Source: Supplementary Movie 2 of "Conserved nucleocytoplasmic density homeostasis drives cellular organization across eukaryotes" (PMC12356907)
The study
The authors use optical diffraction tomography (ODT), a label-free method that maps refractive index (RI) in 3D, to measure how dry mass density is distributed inside cells, in several eukaryotes and in Xenopus egg extracts. RI rises linearly with dry mass density.

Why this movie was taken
Early C. elegans embryos serve as an in vivo system in which cells divide and their sizes change, and tetraploid embryos are included to look at the role of chromatin content. Left: wildtype (N2, diploid) embryo. Right: tetraploid embryo (line 1-4-7, derived from strain SP346). No fluorescent marker is used; colour shows RI, from low (dark blue/purple) to high (yellow), range 1.34-1.41. Embryos were mounted in M9 buffer between coverslips with 20 µm bead spacers, and axial drift was corrected. One image per minute; printed clock 1.0 to 80.0 min. Scale bar 20 µm. The left panel is blank in the last frame, for a reason not stated. It is not stated whether the images are single slices or projections.

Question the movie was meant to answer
How is RI, and so density, distributed within the cells of wildtype and tetraploid embryos during the first divisions, and does this change over time?

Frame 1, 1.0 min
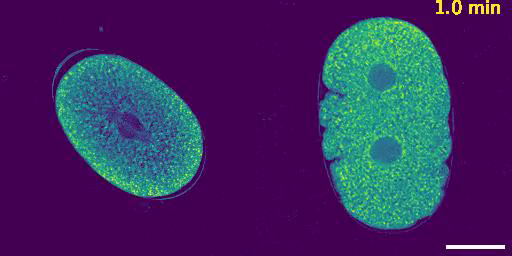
A newly fertilised C. elegans egg is one large cell inside an eggshell, its cytoplasm packed with yolk granules, lipid droplets and mitochondria. Normally the maternal and paternal pronuclei migrate together, centre and rotate with their centrosomes, then form a spindle along the long axis that divides the zygote unequally. Refractive index reports dry mass density, so the movie asks whether nucleus and cytoplasm keep their densities as cells divide and shrink, and whether doubled chromatin changes this.

Both embryos are still single cells. The wildtype zygote is entering or already in first mitosis: a low-density, lens-shaped region lies centrally along the long axis, tapering toward both ends where the centrosomes should sit. A faint line within it may be the boundary between two joined pronuclei, so prophase or early spindle assembly both fit. Its cytoplasm reads densest under the cortex (about 1.38) and falls smoothly to about 1.36 around the spindle. Asters may exclude some granules, but the decline is broader than the spindle and the tetraploid has almost none, so uneven reconstruction with depth is a likely cause.

The larger tetraploid zygote (about 70 µm long, against 54 µm) is earlier. Its two round pronuclei are still apart in undivided cytoplasm, and the cortex is folded inward along both flanks, consistent with actomyosin-driven ruffling. Despite their chromatin, these pronuclei are less dense (about 1.366) than the surrounding granule-rich cytoplasm (about 1.38).

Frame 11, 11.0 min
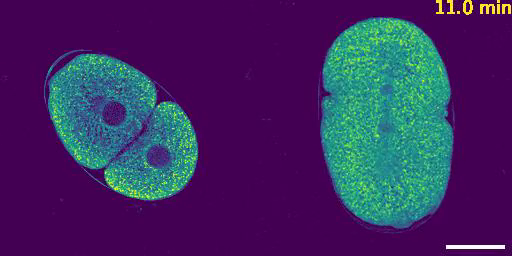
Both zygotes carried out mitosis and cytokinesis, the wildtype several minutes ahead. Its low-density spindle region stretched along the long axis by 3 min, the cortex began to furrow at 4 min, and a complete boundary separated a larger cell (presumably AB) from a smaller one (P1) by 8 min. The quick elongation suggests the lens at 1 min was already a spindle nearing anaphase. The daughter nuclei then reformed and swelled, staying less dense than cytoplasm, probably by importing soluble protein and water while excluding granules. The pale patch beside each nucleus, away from the division plane, is probably the centrosome region.

In the tetraploid, the pronuclei met by 3 min, centred and gave way to a long-axis spindle. The one-sided fold relaxed by 9 min, as a pseudocleavage furrow would. By 11 min new furrows indented both flanks, and two small reforming nuclei were already less dense than cytoplasm, despite freshly compacted chromatin.

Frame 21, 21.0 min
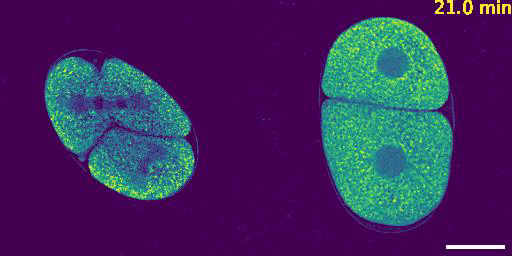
The wildtype embryo enters its second round of division, with AB ahead of P1. AB's round nucleus gives way to a low-density spindle region by 18 min, lying across the long axis, while P1's nucleus is still round. P1's nucleus becomes irregular at 19 min, and by 21 min only a diffuse low-density region remains, consistent with mitotic entry. Between 19 and 21 min AB's spindle skews as the cell furrows, and one future daughter extends alongside P1. In other work this skew is driven by chiral actomyosin flows in AB's cortex rather than by the spindle elongating against the eggshell (PMC7394549); the movie shows the rotation, not its cause. Two small reforming nuclei are already low in density between larger pale patches, probably centrosomes.

The tetraploid completes cytokinesis around 14 min. A transient pale patch at the new boundary is probably spindle midzone remnant. The lower, larger cell is presumably AB. Both nuclei swell from about 5 to 9–10 µm in diameter between 12 and 21 min yet stay similarly less dense than cytoplasm, so they probably import macromolecules along with water rather than simply diluting their chromatin.

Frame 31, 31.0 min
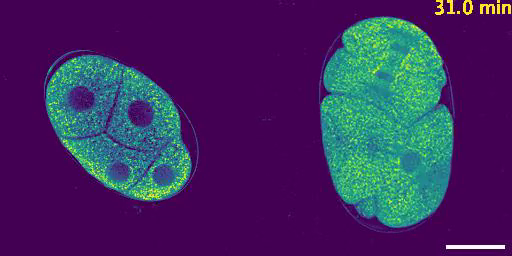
The wildtype embryo reaches four cells. The boundary between AB's daughters is complete by about 24 min; P1 furrows from 23 min and splits by 26 min into presumably EMS and the smaller P2. The cells form a diamond, with ABp touching both EMS and P2, a contact that other work shows lets P2 send ABp a Notch signal (PMC5769634). All four nuclei swell yet stay less dense than cytoplasm. ABa's and ABp's are larger, about 8 µm against 6–7 µm, perhaps because they reformed earlier. They also read lower, but so does the cytoplasm around them: the step at the nuclear edge is about 0.025 in ABp and 0.022 in P2, so central position may explain much of the difference. The outer cytoplasm of EMS and P2 is denser than that of the AB daughters at the same depth, so the posterior pair may have inherited more granules.

The tetraploid repeats the sequence, and AB again leads: its nucleus becomes an oblique spindle region by 26 min, while P1's follows by 28 min along the long axis. These regions contrast less with cytoplasm than the nuclei did, as expected once envelope breakdown lets contents mix. By 31 min both cells are furrowing, P1 bulges into AB's cleft, and small low-density nuclei are reforming, so nuclear dilution is re-established within minutes of segregation.

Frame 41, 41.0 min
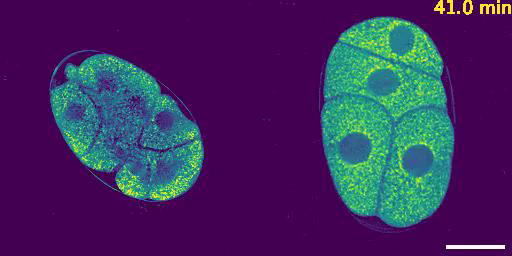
The wildtype embryo's third division round runs in lineage order. ABa and ABp enter mitosis nearly together: their nuclei lose sharp edges by 33 min and blend with cytoplasm by 34 min as envelopes probably break down. Their furrows and small reforming nuclei appear by 36 min. EMS keeps its round nucleus until about 36 min, then loses it and is furrowing by 41 min. P2 follows, its nucleus now a diffuse pale region. Such lags fit known asynchrony, in which P-lineage cells inherit less of the mitotic regulators PLK-1 and cyclin B3 (PMC7859328). Some AB granddaughters probably lie out of plane.

The tetraploid finishes cytokinesis into four cells around 34–36 min. All four nuclei swell, and granules line their edges by 41 min. The presumed AB daughters' nuclei grow to about 10 µm and become less dense, from about 1.368 to 1.362 between 35 and 41 min, while their cytoplasm does not thin. EMS's changes less and P2's hardly at all. Water entering faster than dry mass could cause this, although nuclei moving fully into the focal plane could contribute. The presumed AB daughters sit side by side. One reached nearly to presumed P2 at 34–36 min, but EMS now separates them in this view. Eggs this stout normally form a diamond rather than a T (PMC5769634), so embryo orientation is the likelier reason.

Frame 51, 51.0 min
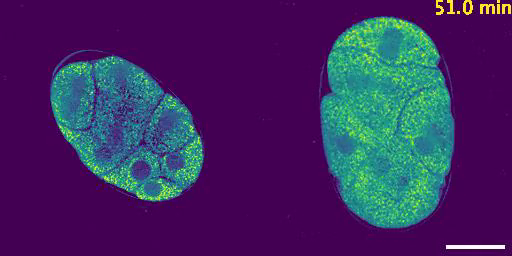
The tetraploid embryo now runs its third division round in the lineage order seen in wildtype. The two presumed AB daughters enter mitosis nearly together: their nuclei are round at 44 min, shrink to irregular low-density patches by 46 min, then stretch into spindle regions lying across or oblique to the long axis by 48 min. Shrinkage fits nuclear contents mixing with cytoplasm as envelopes break down. By 51 min both cells appear to be dividing and small low-density nuclei are reforming. EMS follows, its nucleus blurring at 49 min and nearly blending with cytoplasm by 51 min, while P2's is only becoming irregular. Doubled chromatin thus leaves the order and the density cycle recognisable.

In wildtype, P2 finishes dividing by about 44–46 min, presumably into C and P3. Posterior nuclei swell and remain round at 51 min, while the visible AB granddaughters lose their sharp nuclei between 49 and 51 min, entering another mitosis. AB descendants are therefore pulling further ahead, as expected from their shorter cycles.

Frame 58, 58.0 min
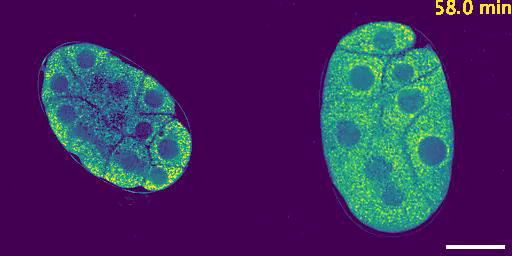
The wildtype AB lineage completes another division while posterior cells remain in interphase. The spindle in the visible anterior cell lengthens by 52 min and its daughters are separating at 53 min; a lateral cell is just ahead, its patches already apart at 52 min. By 55 min all four daughters have low-density nuclei, which round up by 58 min. Two presumed EMS daughters (MS and E) keep round nuclei until 57 min and are both elongated diffuse patches at 58 min, so they are in mitosis together. The embryo also moves and the granule pattern changes completely between these images, so a refocus or some missing time may make the entry look more sudden. Presumed C and P3 still have nuclei, as expected for their slower cycles.

The tetraploid's change between 51 and 52 min is too abrupt for one minute. AB-derived nuclei enlarge, EMS jumps from an anaphase spindle to two daughters with round nuclei, and P2 jumps from a barely irregular nucleus to two small reforming ones. Wildtype P2 needed about 3 min for that step, so a few minutes are probably missing. AB-derived nuclei then remain distinct through 58 min, although the contours of some become uneven. Swelling nuclei in the EMS and P2 daughters stay less dense than cytoplasm, with dense granules gathered around them.

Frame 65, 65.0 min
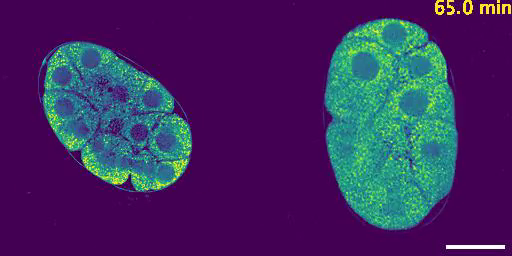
The wildtype embryo divides its two presumed EMS daughters, the more anterior slightly ahead, consistent with MS leading E. A small low-density nucleus is reforming in the anterior cell's progeny by 62–63 min, while the other cell still holds an elongated spindle region, which breaks into separate patches by 65 min. Clefts at the flank deepen, most abruptly at 62 min. AB-derived cells, C and P3 keep their nuclei. These nuclei hardly swell over seven printed minutes, and granules stay almost in place from 58 to 61 and again from 62 to 65 min, unlike at any earlier time. Either these images were taken less than a minute apart or the embryo has slowed; the sudden step at 62 min favours uneven timing. The length of this mitosis therefore cannot be read from the clock.

In the tetraploid, the AB-derived cells enter mitosis in a staggered wave. Three nuclei lose contrast from about 60 min and nearly match cytoplasm by 63 min, as expected after envelope breakdown, and a probable cleavage furrow indents the flank at 65 min. A fourth, large nucleus stays sharp through 61 min, then shrinks to a small irregular patch: nuclear dilution is lost within minutes, much faster than nuclei swell. Presumed EMS and P2 daughters remain in interphase, granules crowding their low-density nuclei. Low-density gaps opening between interior cells are probably fluid-filled spaces.

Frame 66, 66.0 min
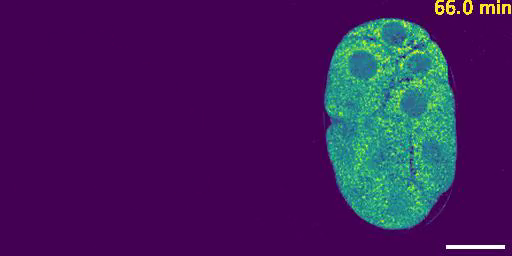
The wildtype embryo can no longer be followed: its panel is blank from this frame. The blank probably reflects the end of its recording rather than a biological event. Whether the embryo was still healthy is less certain: presumed MS and E were completing division at 65 min, but interphase nuclei had stopped swelling over the last images, which closely spaced images or a slowing embryo would both produce.

The tetraploid's AB-derived cells continue through mitosis. The flank furrow persists, and faint low-density patches now lie on either side of it. They could be daughter nuclei beginning to reform, although their contrast is weak. The AB-derived cell on the opposite flank keeps only a diffuse, low-density patch, which fits nuclear contents still mixed with cytoplasm.

The four presumed EMS and P2 daughters keep round nuclei that are less dense than the surrounding granules, so they remain in interphase while AB's descendants divide. Low-density gaps are clearer between these cells, probably fluid along their contacts, but one minute of focal drift could also reveal them.

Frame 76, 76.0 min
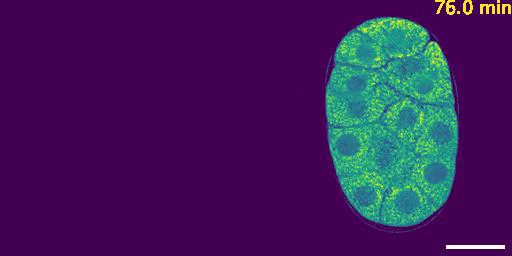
The tetraploid embryo completes its AB-lineage division and then divides the two presumed EMS daughters, the order seen in wildtype. Low-density nuclei become distinct on either side of the flank furrow by 68 min and in a pair on the opposite flank by 69 min, confirming that the faint patches at 66 min were reforming nuclei. They swell and gather granules while staying less dense than cytoplasm.

Of the EMS daughters, the one lying farther from the anterior end loses nuclear contrast first, at 70 min, while its sister's nucleus is still distinct. MS normally leads E, but the pair lies nearly side by side and EMS divided largely across the long axis in this view, so which is MS remains uncertain. By 71 min both nuclei have given way to elongated spindle regions that contrast only weakly with cytoplasm. Furrows and small, again low-density, daughter nuclei appear by 73 min. Presumed C and P3 keep their nuclei until about 74 min. The 75 min image is blank, and by 76 min the more posterior nucleus has faded and the other is irregular, suggesting late mitotic entry.

The low-density gaps between interior cells narrow into thin continuous seams by 76 min, probably as cells press together and fluid redistributes, though a focal shift could contribute.

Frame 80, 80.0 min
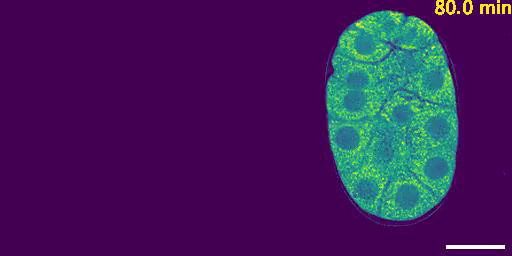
The tetraploid embryo now divides its most posterior cell, one of the presumed P2 daughters and the last of its lineages to do so, while most AB-derived nuclei stay round, low in density and ringed by granules. The dividing cell has a broad, low-density region at 77 min. By 79–80 min a new cleft indents the posterior pole, with small, faint patches on either side that are probably reforming nuclei. The nucleus of its presumed sister, lying just inside, steadily loses contrast from 77 min and is barely distinct at 80 min. That fits mitotic entry a few minutes later, although a focal shift at 78 min could contribute. The leading cell is probably C and the lagging one P3, as expected from P3's slower cycle.

The EMS granddaughters are back in interphase. The outermost, next to the dividing cell, rounds up and gathers granules, and the others swell without losing their low density. One central AB-derived nucleus stays diffuse, so its phase is unclear. To the end, nuclei remain less dense than cytoplasm despite doubled chromatin and smaller cells.

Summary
Early *C. elegans* embryos divide a granule-rich egg into smaller cells on lineage-specific clocks. In interphase the nuclear envelope keeps granules out of the nucleus. At mitosis contents mix, and reforming nuclei swell as low-density compartments.

The wildtype zygote was in early mitosis at 1 min, had two cells by 8 min and four by 26 min. ABa and ABp furrowed by 36 min, EMS by 41 min, and P2 finished by 44–46 min. Another AB division followed at 52–55 min, and presumed MS and E divided at 58–65 min, when images seem unevenly spaced in time or the embryo slowed. That panel is blank from 66 min.

The tetraploid's pronuclei met by 3 min. It had two cells around 14 min and four by 34–36 min. Its presumed AB daughters divided around 48–51 min. EMS and P2 were both divided at 52 min, after an abrupt change that suggests a few missing minutes. AB granddaughters divided by 65–69 min and EMS daughters by 73 min. A posterior cell, probably C, divided by 79–80 min, and its sister's nucleus was fading.

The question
The movie answers this clearly in qualitative terms and only partly in quantitative terms. Interphase nuclei are less dense than the surrounding cytoplasm in both embryos, from tetraploid pronuclei (1 min) through wildtype four-cell nuclei (31 min) to the tetraploid's many small cells (66 and 80 min). Human cell nucleoplasm shows the same sign (PMC7732746). The pattern is cyclic: contrast weakens or disappears at mitosis (51 min, wildtype AB cells; 60–63 min, tetraploid) and returns within minutes (tetraploid, 66–69 min). It can also deepen within interphase: in the tetraploid AB daughters the step from nucleus to cytoplasm grew from about 0.014 to 0.023 between 36 and 41 min, although focus could contribute. Neither smaller cells nor doubled chromatin reverses the pattern. The tetraploid reads denser overall (mean about 1.380 against 1.368), but the wildtype has a lasting decline from edge to centre that ignores cell boundaries and cell cycle, probably from reconstruction. Absolute values and ratios therefore cannot be compared between these two panels. Whether the nuclear-to-cytoplasmic ratio is constant, or differs with ploidy, needs whole-cell RI values from more embryos.

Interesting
1. The tetraploid cycles more slowly. Successive AB-lineage furrows are about 15–17 min apart in wildtype and about 19–20 min in the tetraploid, before the suspected time gap. Extra DNA or temperature could explain this. Larger cells alone should not, because within wildtype embryos larger cells cycle faster (PMC4309120). Confidence is moderate, with one embryo each. Test: time many embryos at controlled temperature, including large diploids.

2. Posterior cytoplasm looks denser in both embryos. P1 exceeds AB at most matched distances from the edge at two cells (12–14 min, wildtype; 18–24 min, tetraploid), and P2's outer cytoplasm exceeds the AB daughters' at four (28–30 and 41 min). Granules may be inherited unequally. Confidence is moderate: the difference recurs, but fades deep in the wildtype, where its gradient dominates, and lower AB nuclei there may be partly artefact. Test: quantify whole-cell 3D RI with yolk and lipid labels, comparing *par* mutants.

3. Granules gather around tetraploid interphase nuclei, already by 41 min and clearly at 66 and 80 min, and thin out there during mitosis. Some wildtype posterior nuclei show similar rings (55–60 min), so this is not special to tetraploidy. Microtubule transport toward centrosomes, or crowding between swelling nuclei and cell borders, could cause this. The pattern is fairly certain, but the mechanism is a guess. Test: label organelles and acutely perturb dynein or microtubules.

